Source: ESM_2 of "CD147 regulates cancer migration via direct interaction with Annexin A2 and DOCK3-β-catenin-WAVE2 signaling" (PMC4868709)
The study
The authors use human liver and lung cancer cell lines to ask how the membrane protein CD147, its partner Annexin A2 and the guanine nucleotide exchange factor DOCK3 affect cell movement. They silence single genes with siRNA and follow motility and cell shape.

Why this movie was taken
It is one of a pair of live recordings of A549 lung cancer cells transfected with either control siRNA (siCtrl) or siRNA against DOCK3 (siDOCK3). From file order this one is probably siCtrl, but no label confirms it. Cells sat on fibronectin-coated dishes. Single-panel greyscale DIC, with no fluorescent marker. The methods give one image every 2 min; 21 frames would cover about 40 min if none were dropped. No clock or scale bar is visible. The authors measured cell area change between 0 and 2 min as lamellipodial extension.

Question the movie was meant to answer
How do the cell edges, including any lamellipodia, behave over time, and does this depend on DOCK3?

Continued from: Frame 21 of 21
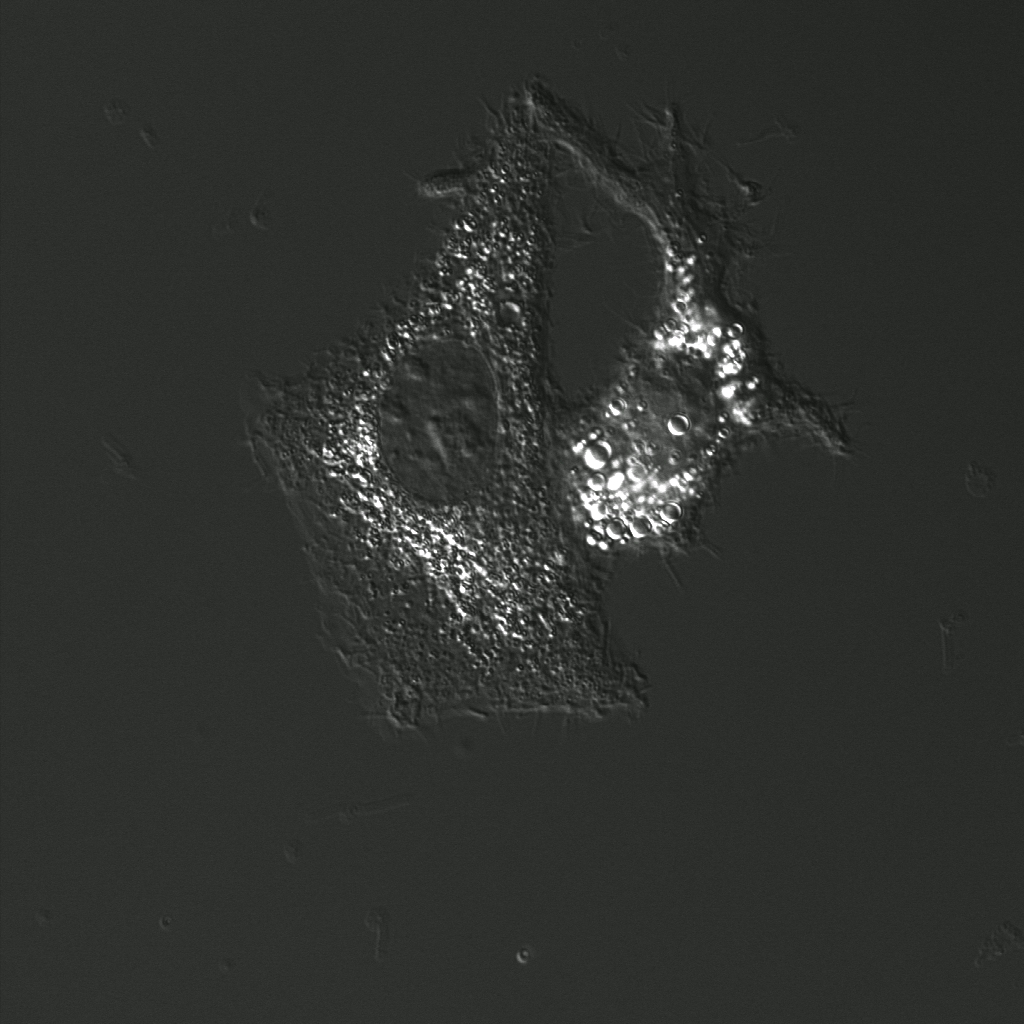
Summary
The two A549 cells reworked their edges for about 40 min (if images were 2 min apart) without travelling. Actin assembly probably pushes membrane out, myosin-driven tension probably pulls it in, and integrin adhesions to fibronectin probably set which points hold; none of these was labelled.

In the larger cell, corners raised flaps and ruffles that collapsed within minutes. Its far lamella was smooth at about 12 min, ragged and lobed at 24 min, then smooth and tense-looking before ruffling again at 36–40 min. Its nucleus barely shifted.

The smaller cell's upper outer margin hollowed between held corners from the first minutes. Its arm's sphere-filled core narrowed, to a thin file by 30 min, and lost most of its refractile spheres toward the nucleus. The nucleus itself slid away from the arm by about a fifth of the larger nucleus's length, with pauses, while the cell's lower margin stayed put. Its side projection sharpened at 24 min, became blunt with a trailing fibre at 30 min, and by 40 min had extended beyond its starting position. This was the most lasting protrusion, yet the cell did not travel along it.

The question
The movie answers the question partly. The edges stay active but balanced: each 2 min the pair gains about 4% of its area and loses about 4%, and total area stays within about 2% of its start. Small flaps, probably lamellipodia or ruffles, form and vanish within about 2–4 min, while neighbouring margins are drawn into concave arcs. Frames 4–7, 10, 13 and 19–21 show this for the larger cell. The smaller cell's side projection (frames 13, 16, 19 and 21) lasts longer but is a narrow taper, not a broad lamellipodium. No broad, sustained lamellipodium forms.

The movie does not answer whether this depends on DOCK3. The condition is unconfirmed and only two touching cells are shown. The paired recording, equally unlabelled, shows two separate cells that also rework their edges in place, so cell contact is not needed for staying put. Confirmed conditions and many cells are needed.

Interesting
1. The smaller cell's side projection re-extends to about where its trailed fibre ended (frames 16–21). Dividing cells are known to respread along retraction fibres (PMC7614879), and something similar may happen here. I am moderately sure of the shared course, but less sure of guidance, because new fibres also fan out. Imaging labelled actin and paxillin, then cutting the fibre with a laser, would test it.

2. The smaller cell's nucleus slides away from its narrowing arm while spheres leave the arm, and neither returns. Arm contraction may push contents toward the cell base, or motors may pull them. I am confident of the movement, not the cause; spheres also move while the nucleus pauses (frames 7–10 and 13–16), so more than one process may act. Blebbistatin, nocodazole and disruption of nuclear LINC complexes would separate these. BODIPY would show whether the spheres are lipid droplets, and LAMP1 or ABCA3 would test for lysosomes or lamellar bodies.

3. The smaller cell's arm remains a striated, curved bridge to its neighbour throughout. It may be a tension-bearing actomyosin bundle anchored at cell contacts. This is a guess, and it cannot be the only restraint if separate cells also stay put. Labelling F-actin, myosin and E-cadherin, with traction microscopy and laser cutting, would show whether it recoils and whether the cells then move.

